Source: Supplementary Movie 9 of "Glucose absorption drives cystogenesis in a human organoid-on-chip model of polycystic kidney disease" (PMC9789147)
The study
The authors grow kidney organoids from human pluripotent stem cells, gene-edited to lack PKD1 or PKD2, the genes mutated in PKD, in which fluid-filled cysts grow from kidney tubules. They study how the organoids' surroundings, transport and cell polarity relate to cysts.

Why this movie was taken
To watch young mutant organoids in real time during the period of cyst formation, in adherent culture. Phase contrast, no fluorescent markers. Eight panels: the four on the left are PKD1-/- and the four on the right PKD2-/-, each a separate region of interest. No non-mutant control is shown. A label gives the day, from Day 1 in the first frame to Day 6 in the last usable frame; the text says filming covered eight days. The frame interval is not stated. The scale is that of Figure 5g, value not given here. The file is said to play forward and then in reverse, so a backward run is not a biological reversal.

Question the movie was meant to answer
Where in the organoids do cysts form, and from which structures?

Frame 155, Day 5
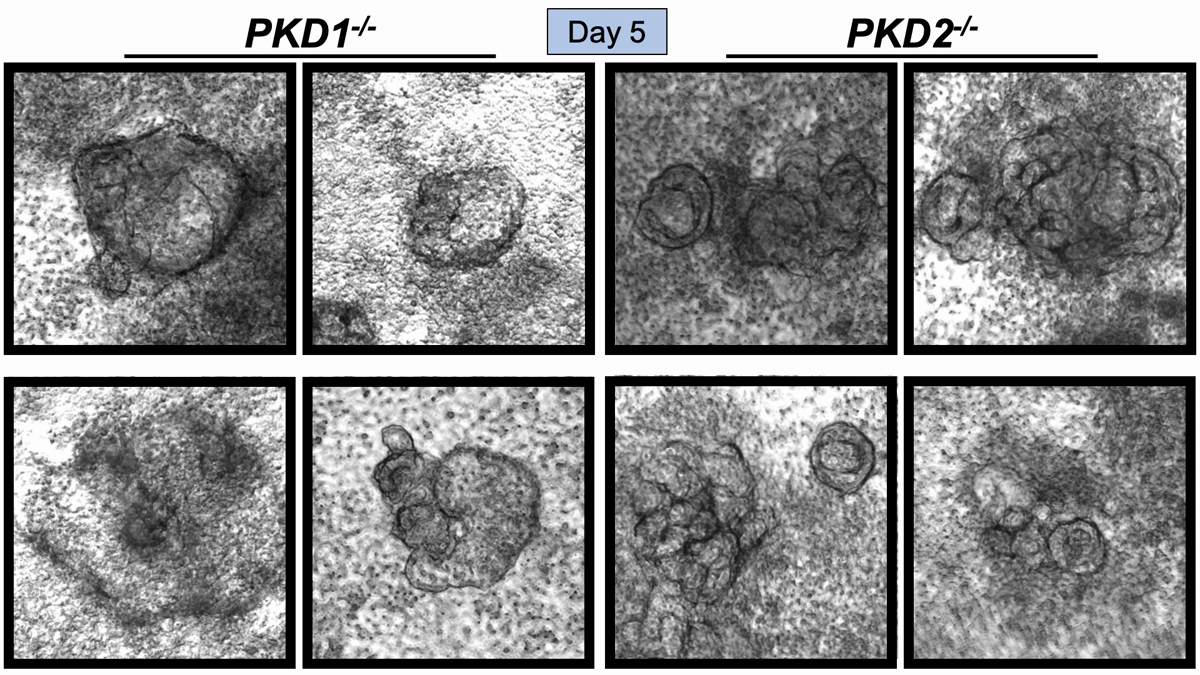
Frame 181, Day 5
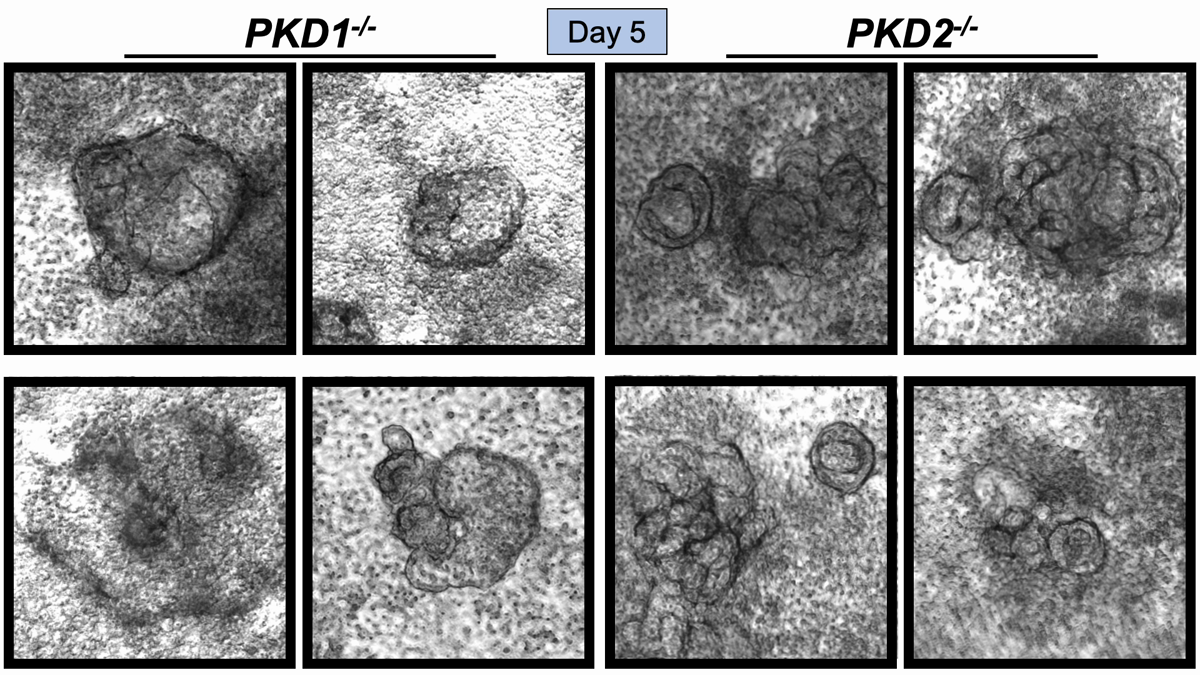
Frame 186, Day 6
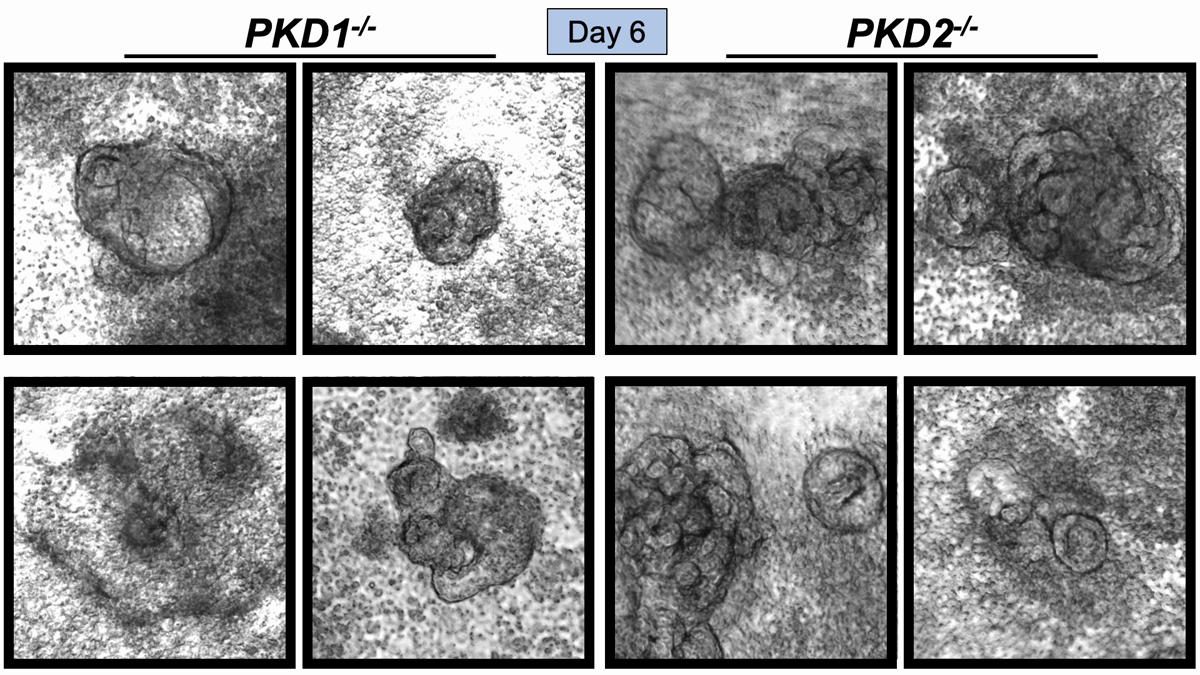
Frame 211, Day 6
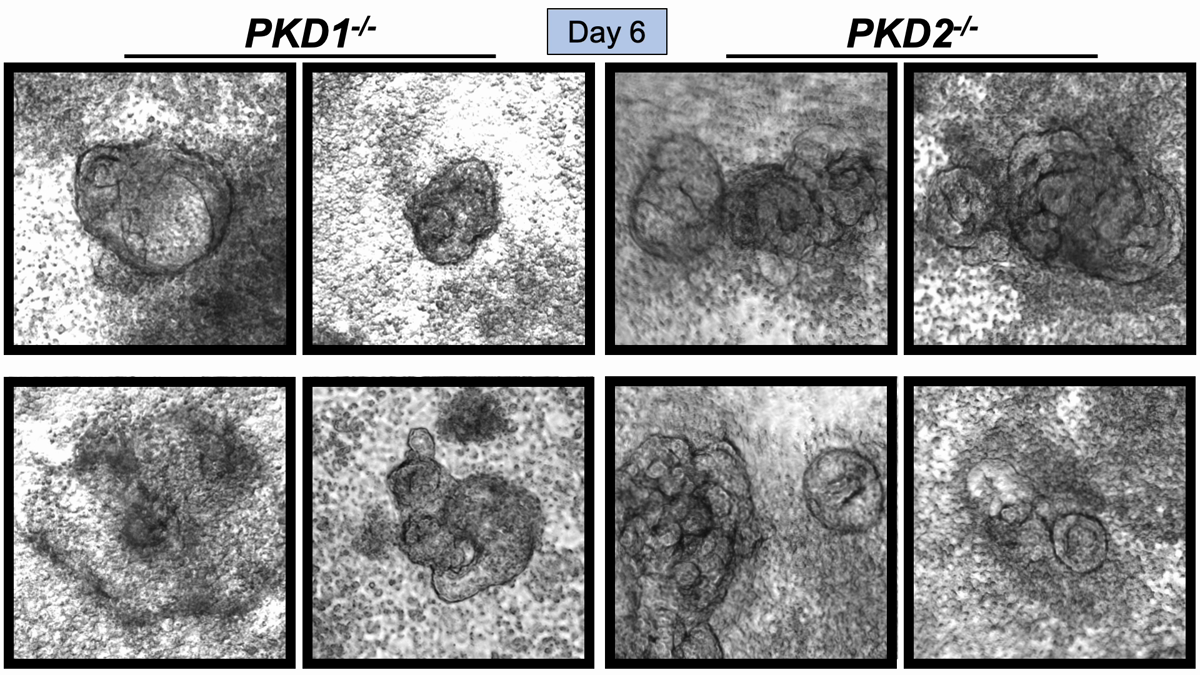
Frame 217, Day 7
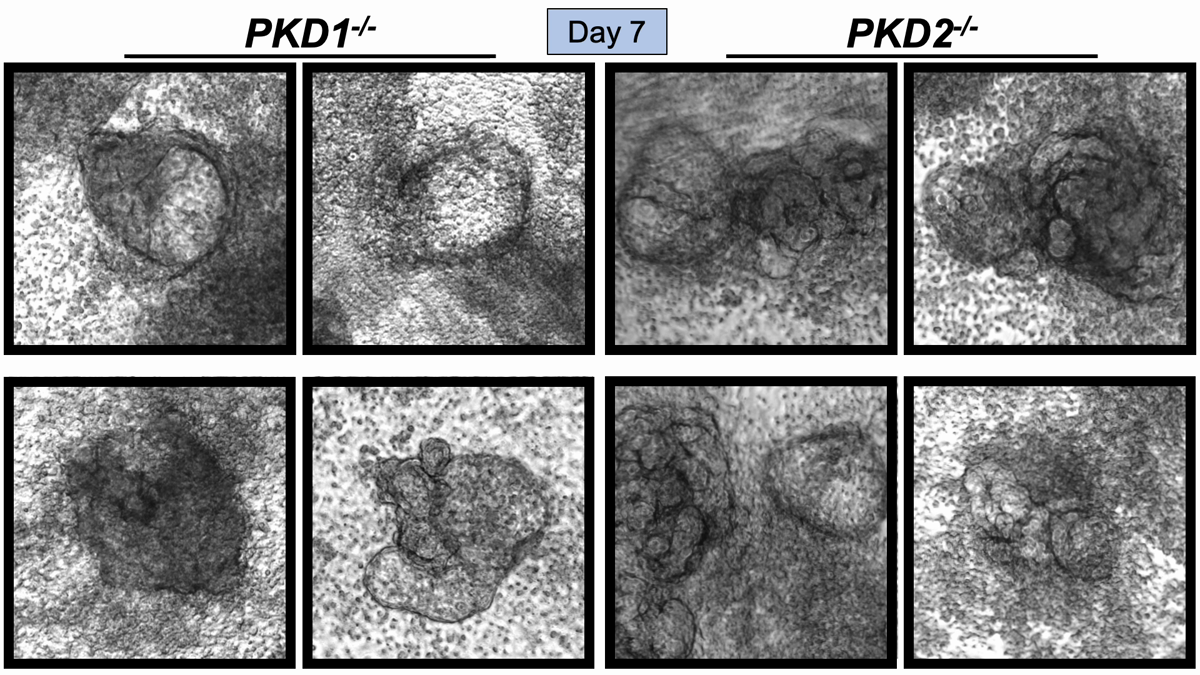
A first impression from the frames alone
Possible deflation and reinflation of one cyst at the same site. Seen: the organoid is a dense cap joined to a pale rounded compartment on Days 4 and 5, a compact sharp-walled dense body on Day 6, a broad blurred pale ring on Day 7, and on Day 8 a sharp ring with a dense cap. The Day 8 layout resembles Day 5, with the cap on the same side and the clear compartment on the other. A dark neighbouring body lies in the same corner on Days 5, 7 and 8 and shows only as a trace on Day 6, so the field is probably the same but shifted. Inference: one compliant stretch of epithelium may have lost its fluid and refilled, rather than a new cyst forming elsewhere. This would mean mutant cysts can cycle through leak and reseal. Alternatives are refocusing, rotation that hid the lumen behind the dense cap, or a wrong image for Day 6, since two other Day 6 panels are repeats.

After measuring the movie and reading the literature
One kidney cyst may have emptied and refilled
In eight daily snapshots, one mutant kidney organoid (1 of 8 shown) is smaller and without its clear compartment on Day 6 and has one again on Days 7 and 8; this resembles the cyst deflation that the same paper describes under flow, but single-plane daily images cannot show that fluid left and came back.

What would settle this cannot be tested here: there are no z-stacks, no lumen dye and no images between days. The claim rests on 1 of 8 organoids at one time point.

Kidney organoids lacking PKD1 grow fluid-filled cysts from their outer epithelium. The first reader saw one small organoid lose its clear compartment on Day 6 and have it again on Days 7 and 8, and asked whether a cyst had leaked and refilled.

The change in appearance is real. The movie is eight daily stills played forward and back. The Day 6 outline is 7,320 px², against 9,790 on Day 5 and 14,340 on Day 7, whose blurred edge makes that area uncertain. The wall is sharp on Day 6 and no pale compartment is visible. My pale-area measure is weaker than the eye: it scores Day 5 no higher than the compact Day 3 body, and the Day 6 display was stretched.

Two other PKD1 panels reuse earlier images on Day 6; this one does not. Its background matches Days 5, 7 and 8 better than other panels do, although some same-panel pairs fall inside the null range. Supplementary Figure 7b prints the same compact image at d24, but another row there disagrees with the movie, so a mislabelled day remains possible.

Fluid loss and regain is the likeliest reading, at about 50%. Rotation is next, at about 30%: the body is displaced against its background, though it is narrower than on Days 4, 5, 7 and 8. A tear, its resealing, and reuse of the same epithelium are inference.

The kind of behaviour is known. The paper reports 'breath-like' expansion and deflation of cysts under flow, probably by rupture. Pancreatic organoids inflate, collapse and re-expand in culture, modelled as rupture under pressure.

One narrow point remains. The text calls the behaviour unique to flow, and its plot ends at five hours. In Movie 3, a diffusive static chip, one mutant cyst loses 24% of its pale area within the measured box over two five-minute steps at about 9.8 hours, then regains about two thirds of that by frame 143, while nearby debris stays fixed. I saw no abrupt collapse in sampled frames of Movies 1, 2 and 4. So this is one cycle in one cyst, and a disturbance of the chip is not excluded. The useful experiment is to film adherent mutant and control organoids in 3D every few minutes with a lumen dye.

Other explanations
1) Rotation or tilt hiding the lumen behind the dense cap, no volume loss: about 30%. For: Day 6 long axis 112 px and the body's displacement; no z-data. Against: its 85 px short axis is below those of Days 4, 5, 7, 8 (101, 101, 121, 117), and the cap must return to the left. An unseen flattened axis could still allow this. 2) Wrong or mislabelled Day 6 image: about 12%. For: two other PKD1 Day 6 panels repeat other days, and the last row of Supp Fig 7b disagrees with the movie in day order. Against: Supp Fig 7b prints this same compact image at d24 while giving distinct d24 images for the two repeated panels. An image of the same field from another day, when the body was compact, is not excluded. 3) Focus and contrast alone: about 8%. The sharp wall and smaller outline argue against it; the display stretch argues for part of the effect. 4) Resorption and a new cyst on the same side: cannot be told from refilling; counted inside the 50%.

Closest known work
PMC9789147 (source, opened) is the nearest: PKD organoid cysts deflate and re-expand, rupture proposed. Differs: flow chips, minutes to hours; text denies oscillation in static chips. PMC7903752 (opened): mouse pancreas and cholangiocarcinoma organoids inflate, suddenly collapse and re-expand, events 30 min to 2 h, modelled as rupture of the shell with outflow; it cites Ruiz-Herrero et al. on hydraulically gated oscillations (not opened). Differs: not kidney, no PKD mutation, lumen secretion assumed. PMC12807866 and PMC10997591: abstracts only, lumen permeability/pressure and electrically driven inflation; background. Left as new: possible deflation and refilling without flow in PKD organoids, from 1 adherent organoid (indirect) and 1 cyst in a static chip (direct).

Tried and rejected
Duplicate Day 6 image in this panel: rejected. A different organoid or field: made unlikely, not excluded. My first forward/reverse frame mapping was wrong and was corrected. Supp Fig 7b last row, smaller at d24 than d23 and d25, as a second case: not used, because its day order conflicts with the movie. The large lower-left PKD1 cyst becoming a compact dark body by Day 7: looks like shrinkage, not measured. Supplement images were not available to the sandbox for measurement. In the Movie 3 measurement the box cut the top of the cyst, so its percentages apply to the part inside the box.

